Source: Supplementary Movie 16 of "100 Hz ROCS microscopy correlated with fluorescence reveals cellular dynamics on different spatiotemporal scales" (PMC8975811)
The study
The authors improve rotating coherent scattering (ROCS) microscopy, a label-free method in which a laser beam circles the sample at a steep angle and the back-scattered light is summed over 10 ms per image. They use it to film fast motion in several kinds of living cells.

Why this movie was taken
It is the control for the Latrunculin A experiment on J774 mouse macrophages (cell type taken from the text; the caption does not name it). Latrunculin A (LatA) blocks actin polymerisation and is dissolved in DMSO. Left panel: DMSO solution without LatA. Right panel: the same amount of DMSO solution with LatA (stated final concentration 0.4 nM). Colour is scattered-light intensity (dark to red to yellow-white), not a fluorescent marker; the main experiment used evanescent illumination, which mainly shows the cell cortex near the coverslip. Acquired at 100 Hz; printed clock 2.00 to 19.96 s, so about 0.04 s per movie frame. Whether clock zero is the moment of addition is not stated. No scale bar.

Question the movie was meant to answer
Does adding the solution change the cell and its filopodia, and does this depend on LatA?

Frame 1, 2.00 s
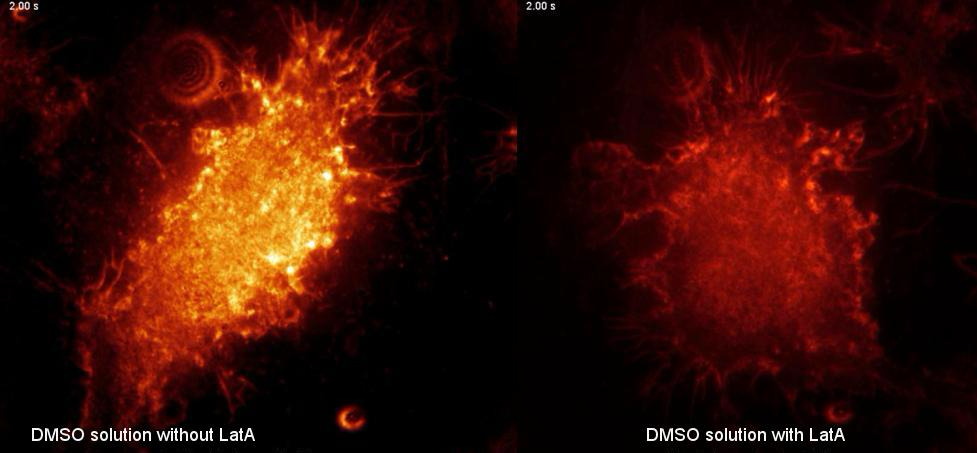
These are two macrophages spread on glass, each held in shape by a thin actin cortex under the plasma membrane and probing its surroundings with filopodia, membrane fingers stiffened by bundled actin. Filaments normally turn over continuously: monomers join at the membrane-facing ends while older parts are pulled inward and disassembled, so a filopodium's length reflects the balance between the two. Latrunculin A binds actin monomers and keeps them out of filaments, so existing structures should shrink as fast as their own turnover allows. The DMSO-only cell tests whether solvent or the act of adding liquid disturbs the cell by itself.

At this point both cells keep an intact protrusive system. The control cell is elongated, with branching tufts of filopodia at one end and fine ones along its flank; the LatA cell is broader, with filopodia fanning from opposite ends and curled, probably ruffle-like folds along its margin. The grainy scatter under both bodies probably comes from the cortex and membrane near the glass. The LatA cell scatters less, but with no label this could reflect looser contact or illumination, so it is not evidence of actin loss. Whether the drug has already reached it is unknown; each cell's own later change is the fair comparison.

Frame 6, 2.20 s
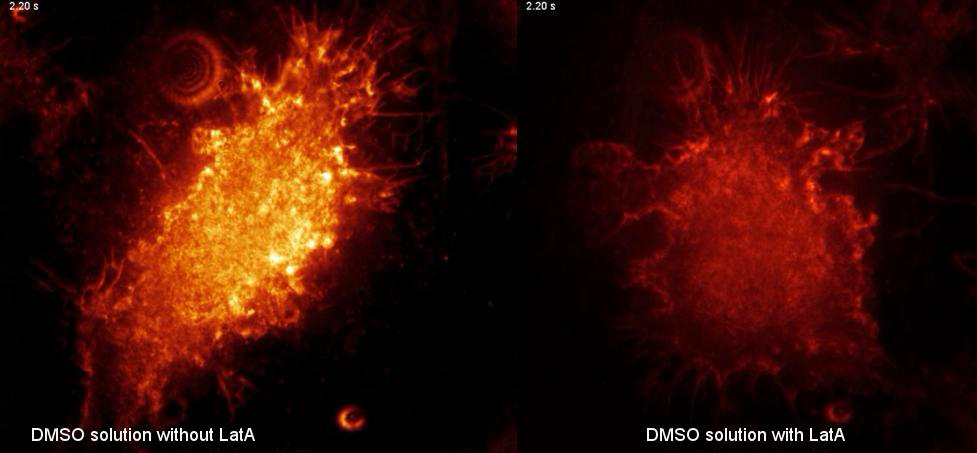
Neither macrophage remodels its outline or its filopodia over this fifth of a second: the tufts on the control cell and the fans and curled margin folds on the LatA cell keep their lengths and attachment points. That is expected whether or not the drug has arrived. In other cells filopodia typically grow or retract at roughly a tenth of a micrometre per second or less, so ordinary turnover would move a tip by only some tens of nanometres here, too little to see. The stillness therefore says nothing yet about LatA.

What does vary is the fine grain beneath the cell bodies. It flickers by about 6% between frames in both cells, with no lasting trend, so the LatA cell is not the more agitated one. This probably reflects nanometre-scale jostling of the membrane, cortex and nearby organelles, since coherent scatter turns tiny displacements into brightness changes; detector noise may add to it. Such jitter does not require filament loss. In the last two frames the faint scatter around the LatA cell, outside its body, falls by about a sixth while the cell itself hardly changes, so something in its surroundings or in the detection is starting to shift.

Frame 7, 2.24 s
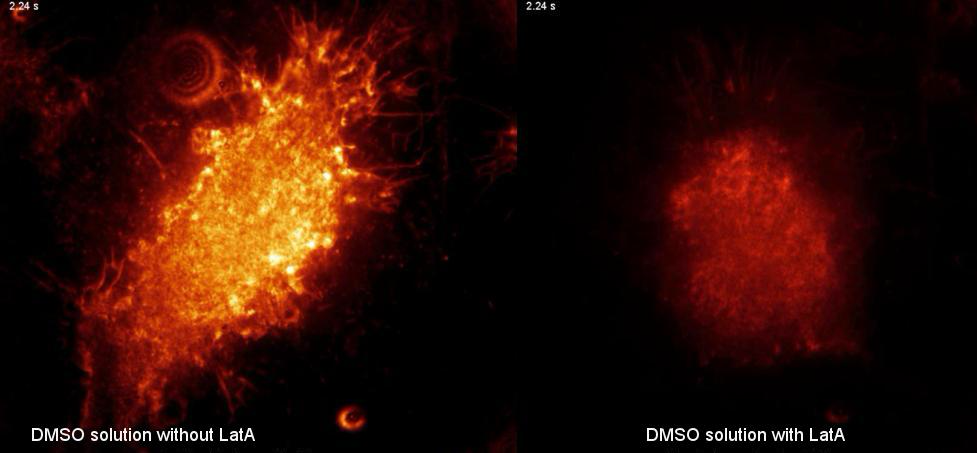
The LatA cell appears to lose its filopodia and margin folds within 0.04 s, but this is far too fast for actin disassembly. Latrunculin must diffuse in and bind monomers, and filaments then shrink only by subunit loss; in other cells such collapse takes many seconds to minutes. Several fans of filopodia and the curled folds drop almost out of view while the body keeps about nine tenths of its scatter, now with a softer edge. The fan at one end survives as faint traces in the same place, so at least those filopodia have not retracted. The neighbouring cell's processes fade at the same moment, and so does a piece of debris near the basal end, which has no actin to lose; this argues strongly against a response of this cell alone.

Most likely the imaging plane or illumination shifted, perhaps as liquid was added, so thin structures at the glass are no longer well detected. A cut in the recording is unlikely, because the surrounding scatter had already begun to fall in the two frames before. The apparently smaller body is therefore not evidence of contraction. The control macrophage keeps its outline and filopodia.

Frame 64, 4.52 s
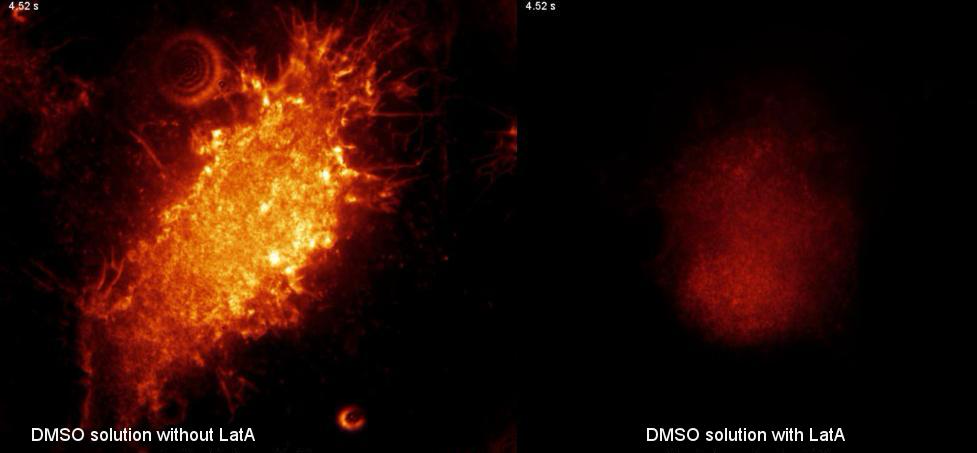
The LatA macrophage still carries protrusions just after the disturbance, so they cannot all have been lost at 2.24 s. At 2.28 s part of the filopodial fan and the side lobe are sharp again in their old places, though roughly five to seven filopodia are detected where about ten were at 2.00 s. From 2.32 to 2.40 s the fan end flares to about one and a half times its scatter while the basal end drops to about a third; by 2.5 s the basal end has recovered and crumpled folds stand out along the margin. Polymerisation could not build these in a quarter of a second, so they were probably existing ruffles passing through the detected height. The neighbour's processes brighten briefly at 2.32 s too. A focal or illumination shift crossing the field, perhaps driven by a liquid front, is the simplest cause, but rocking or partial lifting of the cell would look similar.

The folds blur and dim by about 3 s, after which scatter changes little and remains strongest at the end opposite the former fan, perhaps the thicker cell body. Some real fold or filopodial retraction could be hidden here, so missing filopodia are not yet evidence of LatA action.

The control macrophage keeps its tufts and flank filopodia, so it shows no comparable disturbance.

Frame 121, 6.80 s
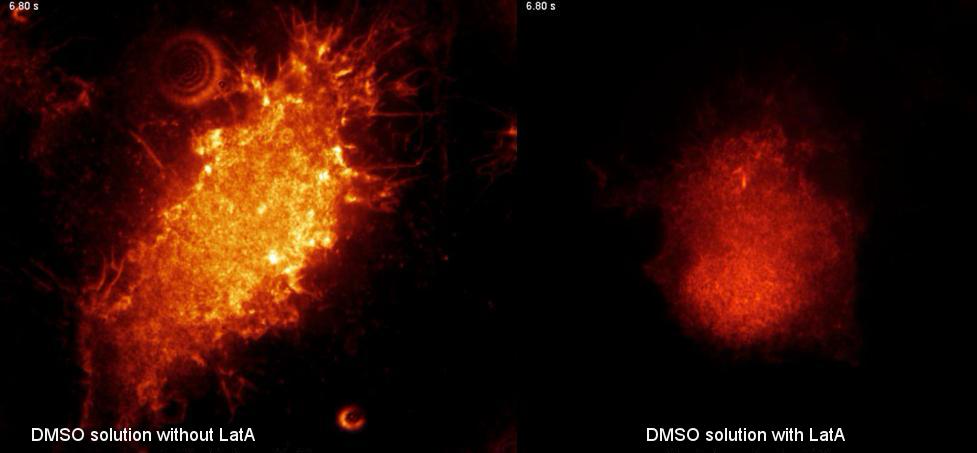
The LatA macrophage is probably not rebuilding its surface but coming back into detection, so its membrane and cortex must have persisted through the dim period. Its scatter rises steadily over these 2.3 s, faster after about 5.7 s, and detail returns with it: a small, sharp fold near the end where the filopodial fan was, a pointed corner on one flank, and a faint margin beyond the body edge seen at 4.52 s. The neighbouring cell's processes reappear over the same period. Two separate cells recovering together fits the focal plane drifting back after liquid addition, and makes lifting and resettling of this cell alone less likely.

The long filopodia have not clearly returned, so whether they survive is still open. Brightening does not measure actin either, so LatA action is neither shown nor excluded.

The control macrophage keeps its tufts and flank filopodia; only bright spots on its surface and margin vary slightly, consistent with ordinary small membrane movements.

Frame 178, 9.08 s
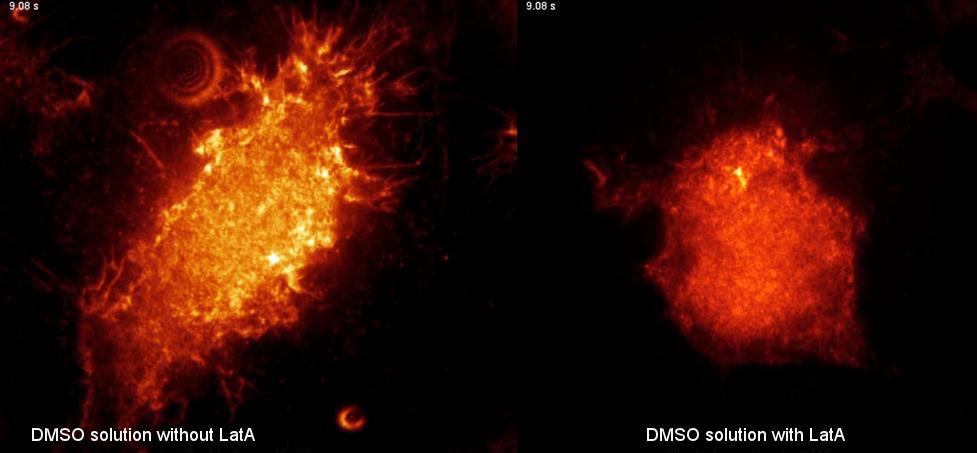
The LatA macrophage is still spread and anchored, which suggests that its cortex and adhesions have not collapsed. As its scatter keeps rising steadily, the thin margin emerges around the body with pointed corners and inward-curving edges between them, in the same positions throughout. In other adherent cells this shape arises where a contractile cortex pulls between fixed adhesions, and heavy actin loss would probably let the margin retract or round up. Scatter also evens out across the body instead of peaking at one end, as expected if the focal plane is nearing the flat underside.

The fold near the former filopodial fan sharpens in place and becomes the brightest structure, and short, stubby projections appear at that edge. Neighbouring processes sharpen too, so this still looks like refocusing rather than regrowth. The long filopodia remain at best faint traces; shortening by LatA is possible but unproven.

The control macrophage keeps its filopodia and outline, and its overall scatter is essentially unchanged.

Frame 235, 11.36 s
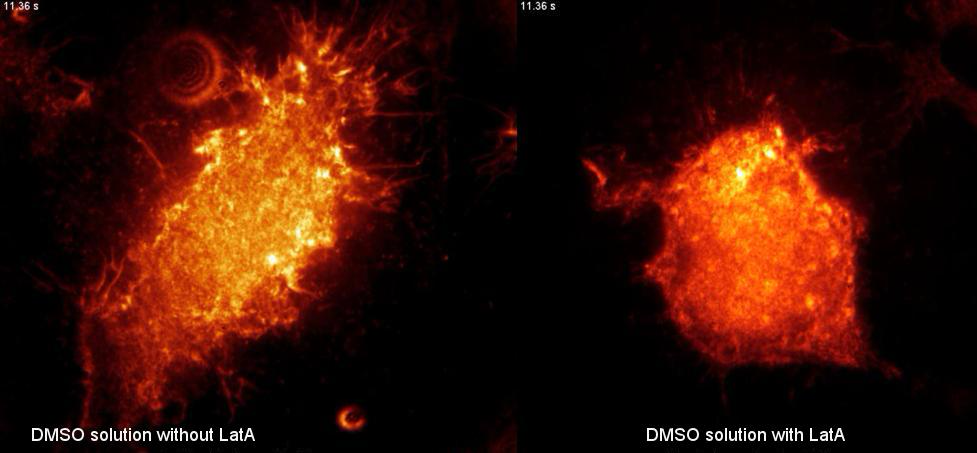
The LatA macrophage still holds its spread shape, and some of its thin processes have evidently survived. As its scatter keeps climbing steadily, fine, straight filopodia reappear faintly beyond the former fan, a thin strand emerges from one basal corner, and another appears at the basal edge where a filopodium stood at 2.00 s. The corner strand is probably a filopodium or retraction fibre still attached to the glass. These processes come into view along their length rather than growing out from the edge, and the neighbour's branching processes sharpen too, so detection is still recovering. The fan looks sparser than at 2.00 s, but incomplete refocusing could explain that as well as partial loss to LatA.

The cell's smooth glow also resolves into patches, small rounded structures along one flank and a second bright spot beside the fold. These may be vesicles, membrane folds or adhesion sites; scatter alone cannot tell. The brightest region is now the fan end, opposite to that at 4.52 s, perhaps because different heights of the cell are detected.

The control macrophage keeps its shape and main filopodia without a measurable drop in scatter; one small hooked process beside its flank fades, an ordinary small change.

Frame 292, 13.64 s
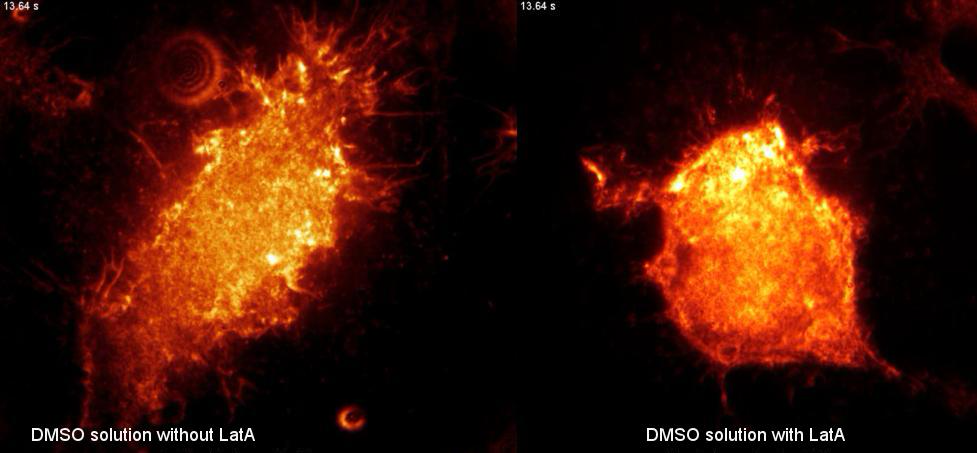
The LatA macrophage keeps its spread outline, so about 11 s after the disturbance its cortex and attachments still carry load. Fine bright lines now follow its edges between fixed corners, most clearly on the flank and along the fan-end margin. In other adherent cells such edges often hold contractile actin bundles, but here they could equally be folded membrane. The corner strand and the process at the basal edge also sharpen without lengthening, suggesting filopodia or retraction fibres that persisted. Short, faint traces begin to show along the tracks of the former basal fan.

Scatter rises steadily across the body. Where the side lobe joins the cell, a spot brightens more than its surroundings from about 12.5 s, in place; this may be a fold coming into focus or gathering locally. Small rings near the basal edge could be vesicles, perhaps macropinosomes.

Fan-end filopodia are clearer but still look shorter and sparser than at 2.00 s. Real loss is possible, yet debris near the basal end, which vanished with the filopodia, has regained under a tenth of its starting scatter. Detection around the cell is therefore far from restored, and missing thin processes cannot yet be counted as lost. The control macrophage keeps its main filopodia and shape; one thin curved process beside its flank is fading while the straight ones persist.

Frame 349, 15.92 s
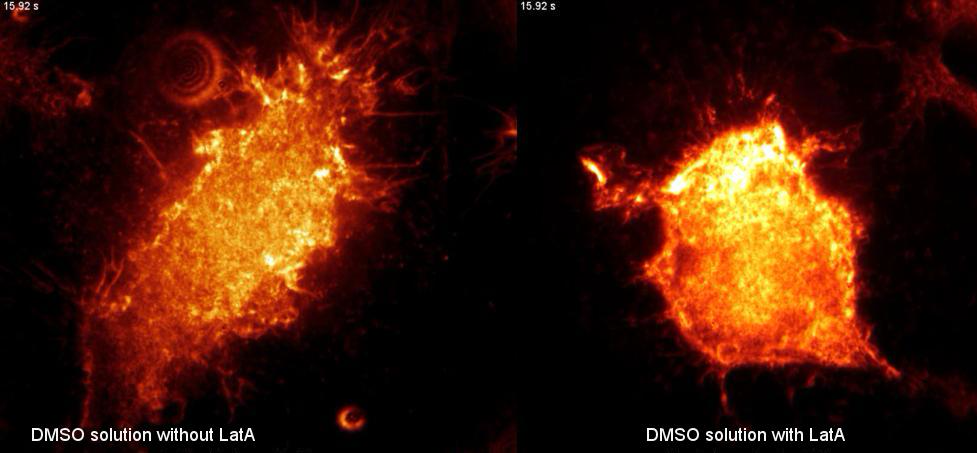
The LatA macrophage keeps its edge architecture nearly 14 s after the disturbance, with no sign of cortical collapse. Very short spikes become clearer along its flanks and basal margin, at fixed positions; several lie on the tracks of the former basal fan, so they are probably remaining bases or pieces of those filopodia, still coming back into detection. The fan-end filopodia sharpen only slightly and still look shorter and sparser than at 2.00 s, but they are much the same ones seen at 2.28 s. Any real loss there would thus fall at or just after the disturbance rather than being continuous. Debris near the basal end is back to only about a fifth of its starting scatter, so incomplete detection remains a rival explanation.

The spot by the side lobe stops outpacing its surroundings after about 14.7 s and then brightens with the whole fan end, which favours better detection over material gathering there. The ring at the basal edge neither moves nor shrinks, which fits a stationary vesicle or a fold.

Latrunculin A binds actin monomers with a dissociation constant near 0.2 µM in other work, and cytosol holds some 10-200 µM of monomer [PMC10638096], so the stated 0.4 nM should sequester very little actin if that figure is right. The control macrophage keeps its outline and straight filopodia, while the thin curved process beside its flank has nearly faded.

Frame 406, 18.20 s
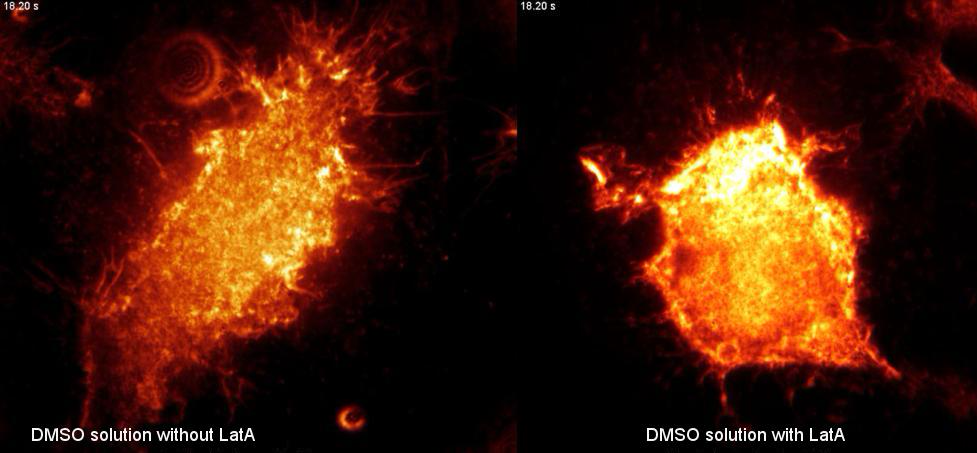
The LatA macrophage has a nearly steady structure, with its margin still held between the same corners and its fold, side lobe, flank spikes and basal strand unchanged in position and length. Its body scatters only a few percent more, but recovery around it is still under way: the neighbour's processes brighten by about a fifth, debris near the basal end reaches about a third of its starting scatter, and more short traces show along the former basal fan. The fan-end filopodia remain sparse without lengthening further. They do not visibly shorten either, so there is no sign of continuing collapse, although slow, drug-limited shrinkage could escape notice in 2.3 s.

A small weakly scattering patch inside one flank becomes slightly more distinct in place. Membrane lying farther from the glass, or a vacuole beneath the cortex, could produce this; it is not evidence of an actin gap. The basal ring persists unchanged.

The control macrophage keeps its tufts, straight flank filopodia and outline. The curved process is now almost gone from view, a small change that shows thin processes can also disappear without LatA, by retracting or leaving the detected layer.

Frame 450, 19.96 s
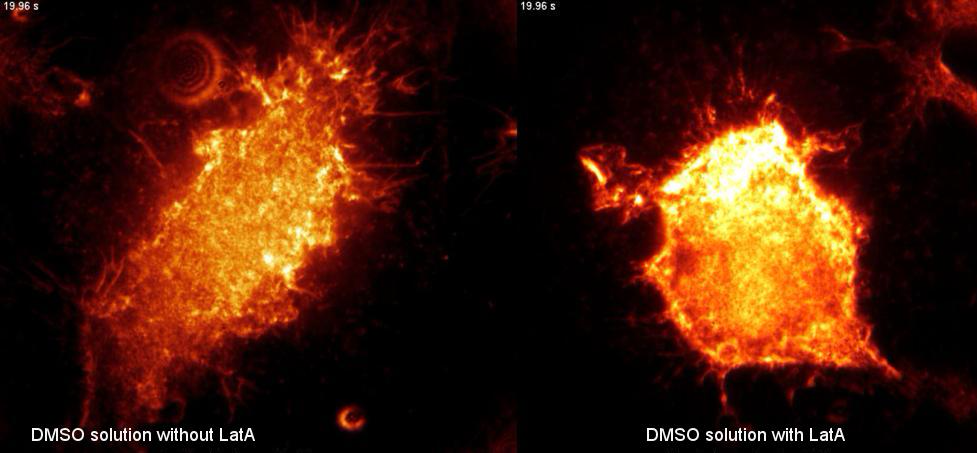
Neither macrophage visibly remodels its main protrusions or margin over these last 1.8 s. The LatA cell keeps its corners, side lobe, basal strand and branched flank process in place, and its sparse fan-end filopodia neither lengthen nor retract. Its cortex and attachments are therefore still holding about 18 s after the disturbance. Scatter continues to creep up, mainly at the fan end, in the neighbour and around the margin, where short traces on the former basal tracks keep becoming clearer. Debris near the basal end is still at only about 40% of its starting scatter, so the movie ends before detection has fully recovered there. None of this brightening need involve actin.

The control macrophage keeps its tufts and straight flank filopodia, so no drug-like loss is seen in solvent alone. The LatA cell ends with fewer or shorter detectable filopodia than at 2.00 s, which is compatible with partial drug-induced loss. However, the abrupt disturbance also affected its neighbour and the debris, and one cell per condition cannot separate LatA from mechanical or focal effects. Longer recordings at stable focus would be needed to see slower actin turnover.

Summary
Macrophages shape their margin with a contractile actin cortex anchored at adhesions, and probe their surroundings with filopodia that persist only while actin assembly balances disassembly. LatA should tip that balance by sequestering monomers. The control macrophage kept its tufts, straight flank filopodia and outline from 2.00 to 19.96 s, with overall scatter within about 3%; its fine grain reshuffled and one thin curved process beside its flank faded by about 16 s.

The LatA macrophage began with filopodial fans at opposite ends and folded margins. At 2.24 s these dropped from detection within one frame, too fast for actin disassembly, together with the neighbour's processes and a piece of debris. From 2.28 to 2.5 s part of the fan, the side lobe and the folds reappeared sharply while scatter flared at the fan end and dipped at the basal end, then all blurred by about 3 s. Scatter rose from about 4.5 s, and the spread margin, side lobe and some thin processes returned in place, most likely by refocusing. From about 16 s the outline was steady: fixed corners, inward-curving edges and sparse filopodia. Short traces of the basal fan and the debris were still strengthening at the end. The cortex evidently kept bearing load.

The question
The movie answers this partly. For the control cell, frames at 2.00 and 19.96 s show nearly the same filopodia and outline, so solvent had no large structural effect within 18 s, assuming solution was present. The LatA cell did change: at 19.96 s its basal fan is reduced to a strand and short traces, its opposite fan is sparser and its flanks have fewer protrusions than at 2.00 s. Some real loss is plausible. A second LatA-treated macrophage in the same study (Supplementary Movie 15) also loses its filopodia from view abruptly, over about 0.6 s, and does not regain most of them in the following 8 s, whereas untreated cells in Supplementary Movie 8 keep theirs for 12 s. That recurrence fits a LatA effect, but in both LatA recordings neighbours and non-cell features change together with the treated cell, so a shared injection disturbance remains possible. In this movie the debris regained only about 40% of its scatter, so missing thin processes may be partly undetected. The control shows no such disturbance to compare. Dependence on LatA is therefore not established; 0.4 nM also seems far too low beside a cytosolic monomer pool of 10-200 µM [PMC10638096].

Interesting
First, the LatA cell's body ends about three times brighter than at 2.00 s and its neighbour about twice, while the debris stays well below its start. A uniform gain in illumination cannot explain opposite changes. The underside may have settled closer to the glass, its cortex or membrane may have become denser, or different heights may be detected. Confidence is low; the second LatA cell in Supplementary Movie 15 did not end brighter. Simultaneous membrane and actin fluorescence with a focus lock and interference-based height measurement would separate these.

Second, the former basal fan returns as short, broken traces on its old tracks, and stationary specks show on the glass around the cell. Filopodia may have partly retracted and left membrane behind, or only parts of intact ones may be detected. In other work adherent macrophages given latrunculin A left a ring of particles on the substrate as they retracted, though over hours [PMC6750930]. Confidence is moderate that the traces are former filopodia, low on cause. A membrane dye with labelled actin would show whether the traces still contain filaments and connect to the cell.

Third, the ragged flanks of 2.00 s end as smoother arcs between fixed corners. Tension between adhesions may have outlasted protrusion. Confidence is moderate for the shape, low for the mechanism. Myosin II inhibition or laser cutting of an arc would test it.

